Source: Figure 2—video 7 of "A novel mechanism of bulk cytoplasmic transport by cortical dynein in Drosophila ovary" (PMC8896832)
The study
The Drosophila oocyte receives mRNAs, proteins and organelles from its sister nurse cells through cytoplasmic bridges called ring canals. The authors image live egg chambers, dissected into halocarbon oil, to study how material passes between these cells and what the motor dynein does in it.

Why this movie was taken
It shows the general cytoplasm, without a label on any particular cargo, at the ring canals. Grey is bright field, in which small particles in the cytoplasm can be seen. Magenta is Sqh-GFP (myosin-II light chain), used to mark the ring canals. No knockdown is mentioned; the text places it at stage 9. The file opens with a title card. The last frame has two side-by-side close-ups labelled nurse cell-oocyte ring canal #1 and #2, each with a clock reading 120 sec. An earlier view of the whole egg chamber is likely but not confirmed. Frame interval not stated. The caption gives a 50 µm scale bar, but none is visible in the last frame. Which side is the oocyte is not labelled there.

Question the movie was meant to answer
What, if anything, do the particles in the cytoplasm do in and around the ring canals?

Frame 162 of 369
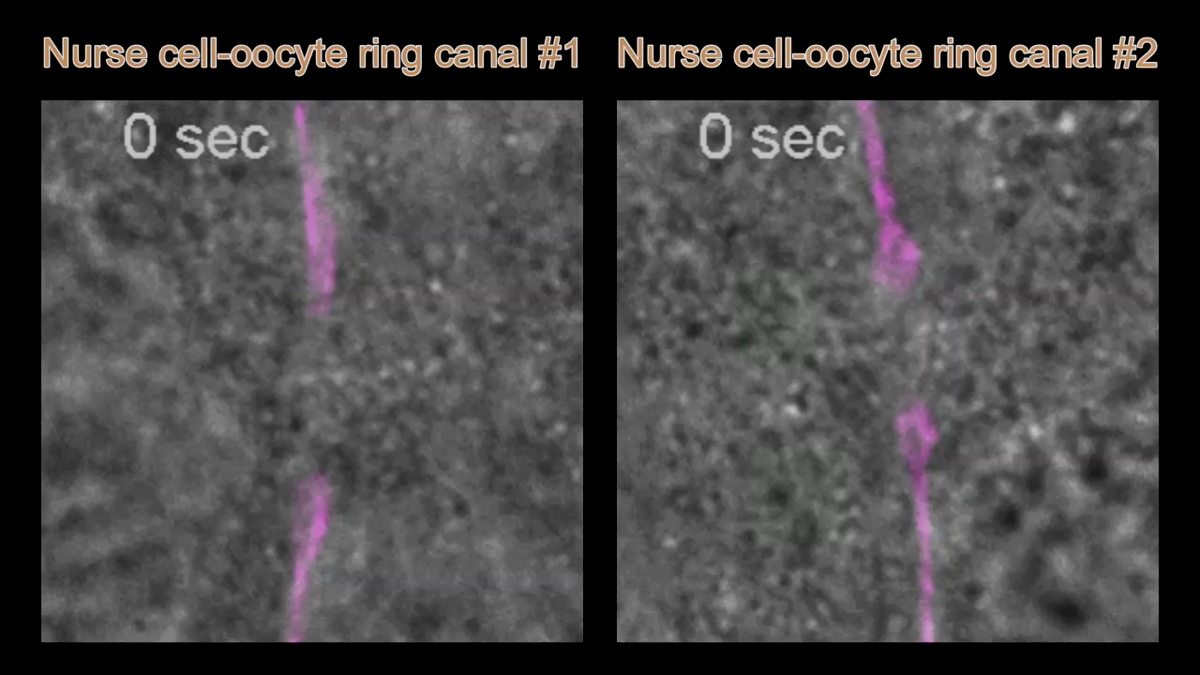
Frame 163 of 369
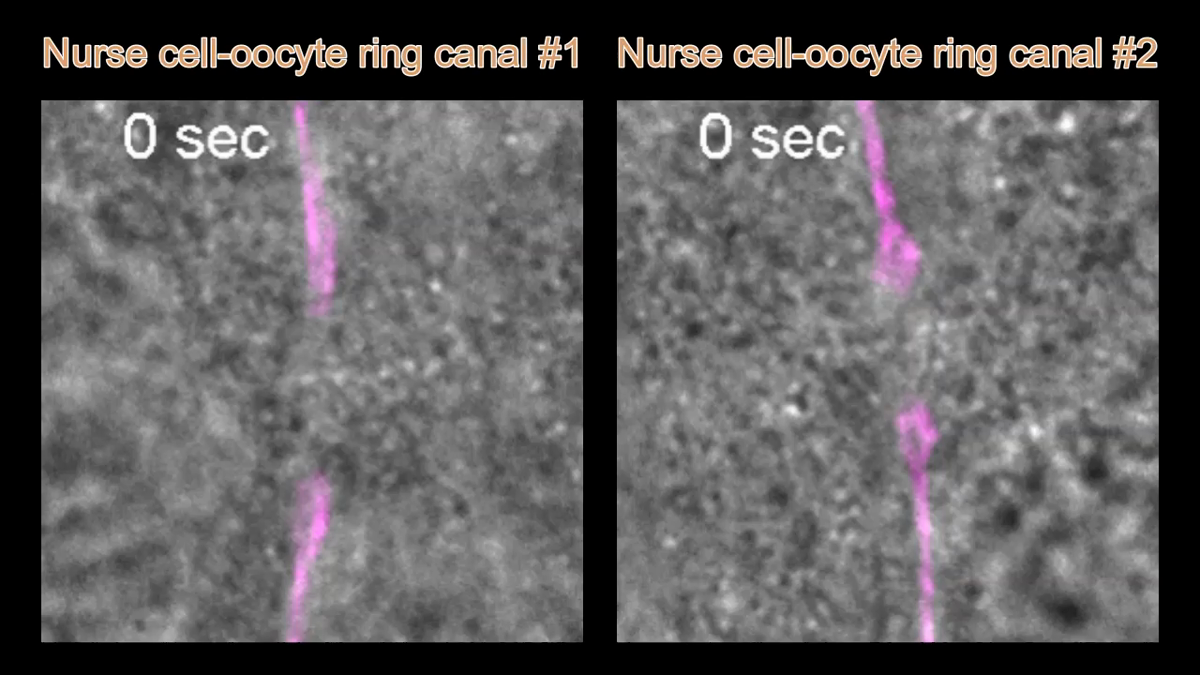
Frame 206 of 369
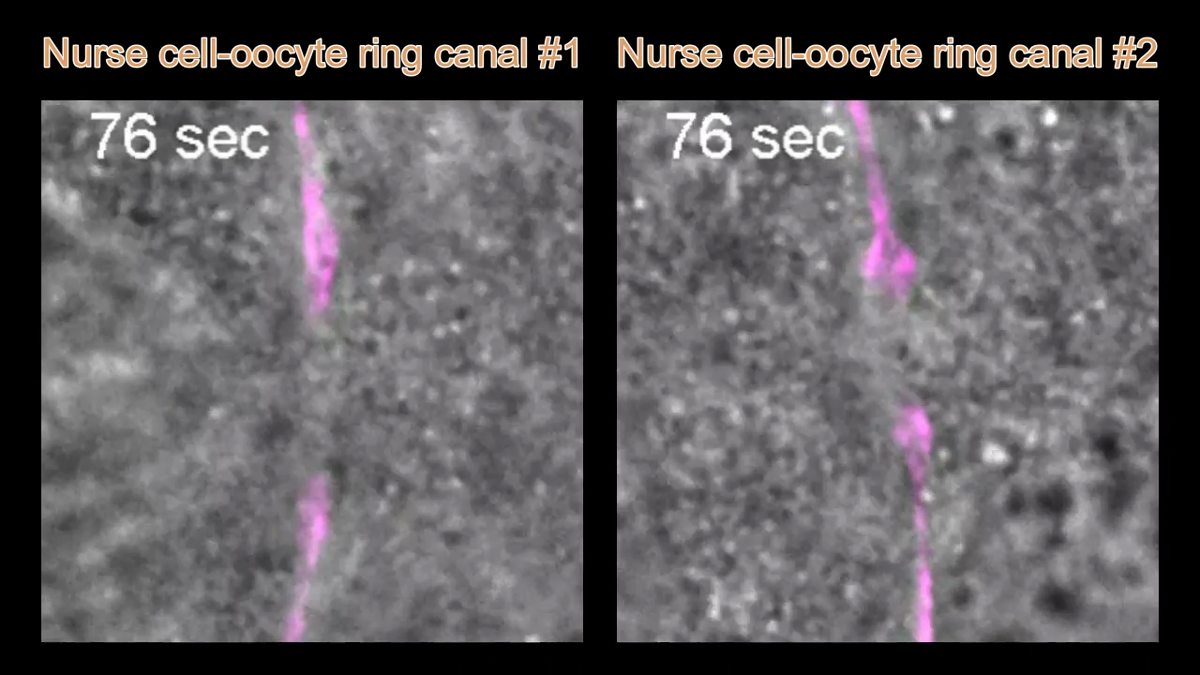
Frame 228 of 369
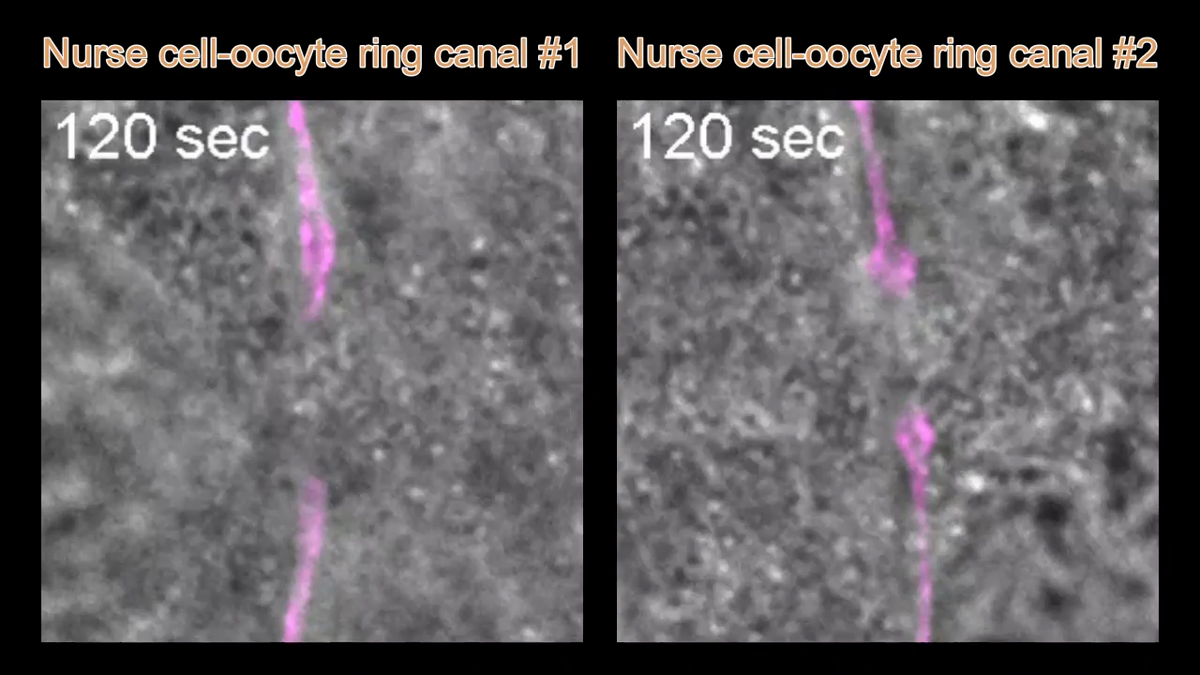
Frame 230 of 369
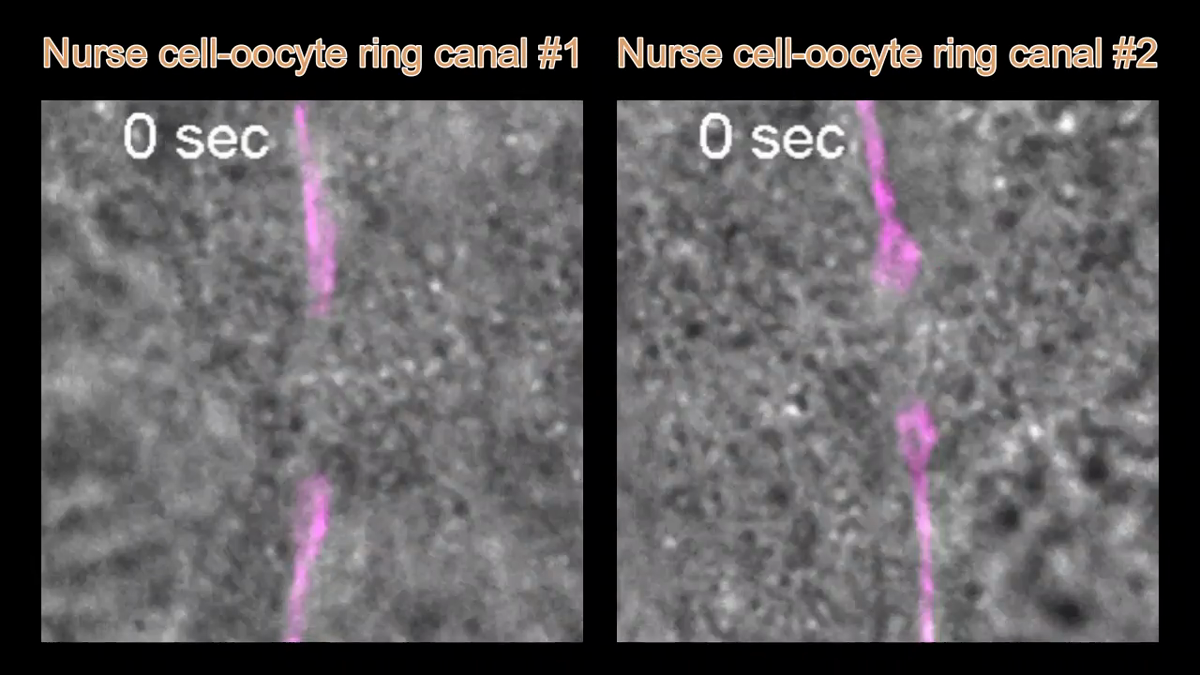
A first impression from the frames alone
Nurse-cell cytoplasm drifts away from the border beside canal #2 while the axial stream enters the oocyte. Frames and notes: material in line with the opening moves into it. Material facing closed cortex drifts slowly away from the border, and a dark patch there stays recognisable for most of the two minutes. Established: a passive fluid pushed or drained through a hole should converge from all sides. Inference: the nurse cell may have an internal circulation that feeds the canal on its axis and returns along the cortex. Cortex-anchored dynein sliding microtubules would produce this; uniform squeezing would not. Only one plane is seen, so out-of-plane motion could mimic it.

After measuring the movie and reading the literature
Cytoplasm also streams past an egg-feeding canal
At one of the two canals filmed in a single fly egg chamber, nurse-cell cytoplasm below the opening streamed along the border and away from the canal for two minutes while a central stream entered the egg; what drives it, and whether it circulates, is untested.

The Drosophila oocyte grows by taking cytoplasm from nurse cells through ring canals. The first reader proposed that beside canal #2 nurse-cell cytoplasm drifts back from the border while a central stream enters the oocyte, as part of a dynein-driven circulation. The decisive tests cannot be run here: there is one plane, the whole-chamber view is a still, and the dynein-RNAi clip was dominated by drift. The one test of generality went against it: none of three other canals shows clear return flow.

What is seen is narrower. I removed duplicate and looped frames to rebuild 61 time points. With the stationary background removed, the measurement recovers the stream through canal #2 at roughly 50-60 nm/s by my scale. That is below the published mean of 140.8 nm/s, so speeds here are uncertain.

The two canals differ. At canal #1, material above and below the opening moves toward it in 13 of 15 and 14 of 15 windows. Below canal #2, 1 of 20 windows is inward. Larger windows give 0 of 6 inward there at all three lags, with outward motion in both halves, above a shuffled null and well above cortex movement. So outward flow is present at one of two canals, in one egg chamber.

Several results narrow the claim. In the first minute the flow below canal #2 runs along the border; a component back from the border appears mainly in the second. Above canal #2 there is no drift in the first half, and the later drift is comparable to rim movement. Canal #1's lower-side convergence fails at the longest lag, and axial bands are only 60% inward at both canals. The dark patch moves toward the border and then back.

My best reading is a stream descending at the left of the crop and passing below the canal, with an axial stream entering the oocyte. That the two are one stream is inference. Flow leaving the plane is the strongest rival. Closed circulation and dynein as the driver are untested.

The source paper describes advection within nurse cells in general and measures it on lines inside canals; its kymographs and model show no off-axis flow. My searches found no report, but older film studies were not read. What is left is one mapped case, worth a three-dimensional flow measurement.

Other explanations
1. Flow leaving the plane or heading to another destination, with overall 3-D convergence on the canal (about 25%). For: only one plane. Against: nothing excludes it.
2. Drift, focus or shape change (about 10% for the lower side; about half for the upper side). For: rims shift up to 10 px; magenta signal falls from about 200 to 111, by bleaching or focus. Against, lower side: cortex about 0.07 px/s versus about 1 px/s, and opposite directions in one frame.
3. Measurement artefact (about 10%). For: estimated speed changes with lag. Against: duplicates removed, shuffled null exceeded, sign stable at three lags and in both halves below canal #2.
4. Uniform squeezing or passive drainage alone: does not predict outward flow below canal #2 in this plane, but fits canal #1; rival 1 would rescue it.

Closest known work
PMC8896832 (opened; source and nearest): same movie, canal advection, and microtubule and GEM movement within nurse cells. What is left as new: the off-axis flow map, with outward flow below one canal and convergence at the other. Only abstract openings seen in search, not opened: PMC5688094 (advection in the oocyte), PMC13622435 (kinesin-linked vortical streaming in the oocyte), PMC7759381 (co-moving cytoplasm in frog egg extract); each differs in cell or system. Bohrmann and Biber, and Gutzeit and Koppa, on particle movement in these follicles are recalled or cited in the source, were not read, and could already describe this.

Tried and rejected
Raw ensemble correlation and nearest-neighbour tracks underestimate speed; kept for sign only. Low-pass tracking of the dark patch did not support the claim. Full-view flow of Fig 3 video 1 was too noisy to show circulation. GEM video: sparse, weak control, two sides disagree. Dynein-RNAi clip: drift-dominated, cannot test dependence. Repeat in three other canals: no clear return flow.

